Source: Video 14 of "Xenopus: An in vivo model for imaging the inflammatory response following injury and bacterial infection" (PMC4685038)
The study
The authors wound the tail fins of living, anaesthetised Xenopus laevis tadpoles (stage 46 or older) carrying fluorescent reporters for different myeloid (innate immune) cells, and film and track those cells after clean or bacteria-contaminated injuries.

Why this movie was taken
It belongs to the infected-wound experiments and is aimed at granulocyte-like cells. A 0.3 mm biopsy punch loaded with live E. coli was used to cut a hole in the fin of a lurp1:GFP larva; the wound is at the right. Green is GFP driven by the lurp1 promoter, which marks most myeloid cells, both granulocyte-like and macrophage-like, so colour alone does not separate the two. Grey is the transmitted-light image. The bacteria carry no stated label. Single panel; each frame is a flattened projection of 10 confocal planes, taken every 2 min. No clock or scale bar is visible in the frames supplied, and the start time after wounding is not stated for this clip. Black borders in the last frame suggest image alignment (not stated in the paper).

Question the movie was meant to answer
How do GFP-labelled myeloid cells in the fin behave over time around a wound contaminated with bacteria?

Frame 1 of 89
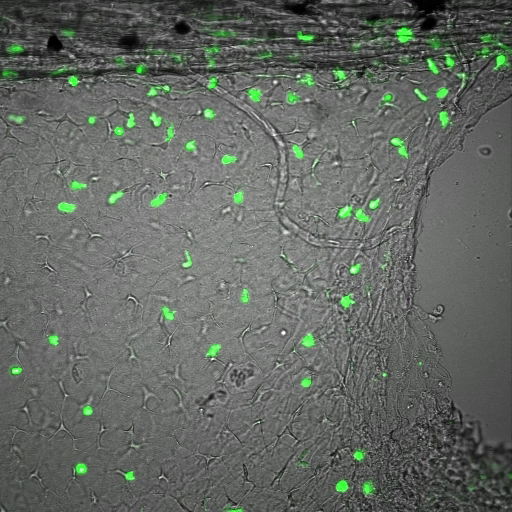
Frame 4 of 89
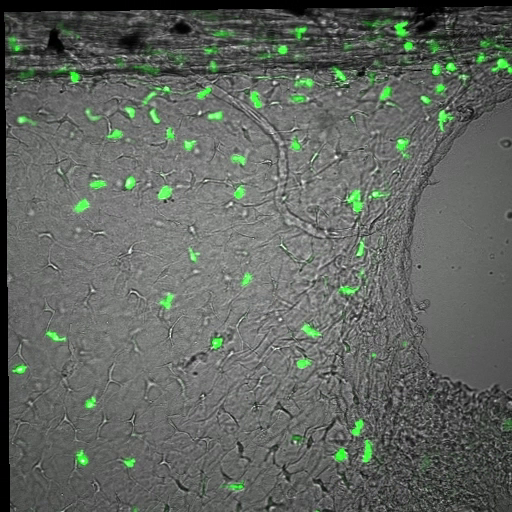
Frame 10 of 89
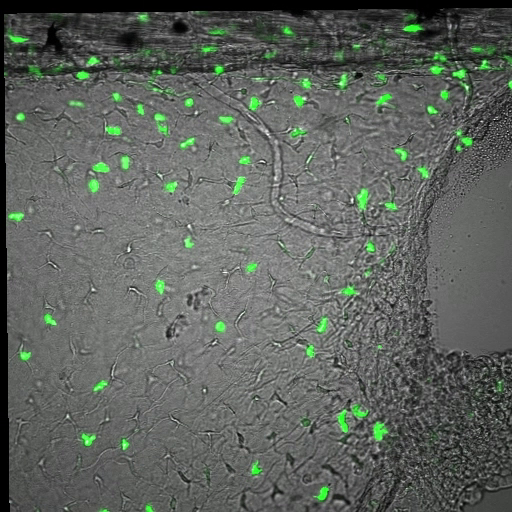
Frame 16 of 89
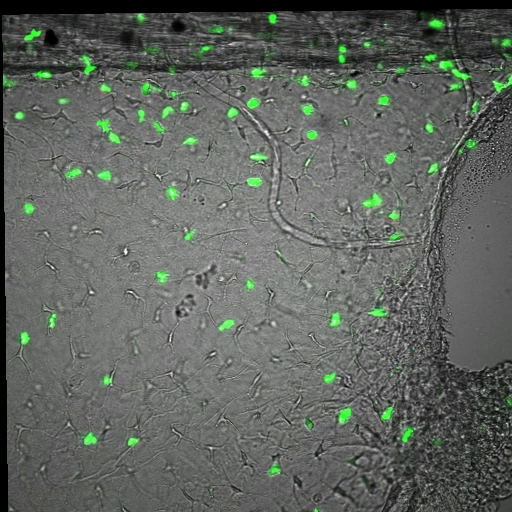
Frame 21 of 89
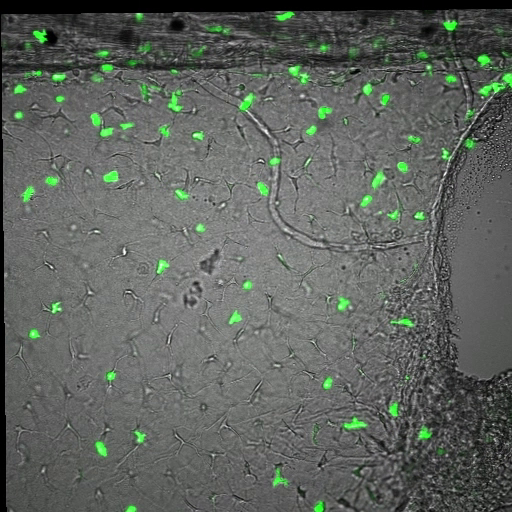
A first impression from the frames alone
A dark marker slides far across nearly fixed mesenchyme and changes direction, suggesting an epidermal sheet sliding over the matrix. The paired dark clumps move toward the trunk muscle quickly in the first ~13 frames, then more slowly to about frame 55. They pause or shift slightly trunkward around frames 63-76, then move woundward by several cell lengths between frames 81 and 88. For most of the clip the nearby star-shaped mesenchymal cells hold position. The fastest woundward movement comes last, long after the edge relaxed. Inference: the clumps may lie in or on an epidermal layer that first recoils with the damaged tissue and later advances toward the wound, making them an unplanned reporter of skin movement far behind the cut. Loose debris dragged over the skin surface is the main alternative.

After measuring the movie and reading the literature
Dark clumps drift over the fin, probably debris
In one film of an infected tadpole fin wound, a pair of dark clumps really does slide over nearly still tissue and reverse direction, but the two small bodies near it that could be tracked do not move with it, so it is more likely loose material than a marker of one moving skin sheet; its depth was not recorded.

Neither test that would settle this, the clump's depth and labelled skin beside it, can be run on these flattened images. What follows separates a measured motion from an inferred cause.

The first reader saw correctly that dark material travels across the fin while the star-shaped cells beneath barely move. Over about 116 min one pair of clumps covered a path of 327 px, ending 170 px nearer the trunk and 67 px nearer the wound. They ran at about 7 um/min for the first 16 min, slowed, almost stopped around frames 55-61, backed 20 px away from the wound, then went 59 px woundward in the last 10 min. Mesenchyme steps averaged 0.3-1.1 px in 8 of 8 blocks, though tissue beside the wound moved by about 20 px early on. The alignment shift is too small to explain the motion, and dirt on the optics is excluded. The clip has 59 real time points.

The step from moving clump to one moving skin sheet does not hold up: 2 of 2 nearby bodies that could be tracked did not follow. A granular ring drifted woundward or stalled through the clump's trunkward run, ignored its reversal and took little part in the late dash. A speck beside the upper lobe was passed, rejoined and left again: separation 8, 24, 0, then 20 px. No faint texture moved with the clump in 3 of 3 windows, although the early window failed to detect even the clump, and a layer fainter than about 2 grey levels would be missed. An earlier, less controlled version gave a few borderline values.

Loose debris suits the preparation. Tadpoles lay in 2% methylcellulose, the punch had been scraped over bacterial colonies, and planes spanned 120-240 um. In 1 of 5 other movies, clean-wound Video 6, one dark particle also glides over fixed mesenchyme, not toward its wound. Against this, clump speed does not follow specimen shifts (Spearman 0.12) and the lobes stay paired. I put debris at about 60%, and two skin faces moving separately at about 18%; myeloid cells pushing the clump is less likely.

Fig 9B shows the clumps without comment, and the passages I read do not discuss them. Skin movement toward larval fin wounds is already described with labelled zebrafish cells. What remains is one real motion with a probably mundane, unproven cause. The useful follow-up is the z-stack depth of clump and ring, with labelled skin on both faces.

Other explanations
(a) Clump on the epidermis of one fin face, ring and speck on the other, each face sliding independently: about 18%. For: the fin has two faces, the lobes stay paired, and the ring's slow, mostly one-way drift suits an advancing epidermis. Against: back-and-forth motion and reversal, and no co-moving texture (a layer below about 2 grey-level rms would be missed). Untested: depth.
(b) Clump carried or pushed by myeloid cells: about 8%. For: GFP cells touch it repeatedly, and about 7 um/min is close to the 5-6 um/min of Fig 9C. Against: by eye no single cell stays with it, and two lobes travel together for nearly two hours. Contacts were not counted.
(c) One epidermal sheet that recoils then advances, as the first reader proposed: about 7%. For: the earliest trunkward step matches in direction the recoil of wound-side mesenchyme (lower block -19 px by f10). Against: 2 of 2 nearby bodies do not share the motion.
(d) Alignment, parallax or dirt on the optics: about 5%. The motion far exceeds the alignment shift, and stroma in the same frame stays put.
(e) Other: about 2%.

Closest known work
PMC7721437 (opened, passages), the nearest: wounded zebrafish larval fin. Basal epidermal cells migrate toward the wound in a wave, analysed over 300 um, stopping within about 15-20 min, while the superficial layer closes by purse string. Same: skin far from a cut moves toward it. Differs: labelled skin, early and brief; no late dash or reversal described in the passages read.
PMC3527495 (opened, passages): zebrafish fin fold. Epidermal contraction by an actomyosin cable within the first hour, then slow tissue velocity (0-10 um/h scale). Same: early skin displacement in a fin with two epidermal layers around mesenchyme. Differs: labelled skin, later speeds far below this clump's about 7 um/min.
PMC11361710 (search abstract only): burn-induced keratinocyte migration in zebrafish.
Left as new: only the description of one reversing dark clump in one tadpole movie, with no established biological meaning.

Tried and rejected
Search for a faint layer moving with the clump: the first version used a fixed mean displacement and gave a few borderline values at the expected spot (up to z 3.8, upper region f61-75; 2.9-3.1 elsewhere) with no local null. The recentred version with null, clump-kept control and injected layers was negative near the clump in three windows; f61-75 and the distant regions were not rerun with it. Correlation of clump speed with specimen shift: none, against the debris-drag mechanism. A first backward track of ring and speck locked onto mesenchyme and was discarded; the ring was retracked from several seeds (they differ by up to about 8 px at f46). The speck is used only from f46 to f82. Lobe tracks before f9 and lower-lobe tracks after f82 are unreliable, so whole-clump centroids were used.

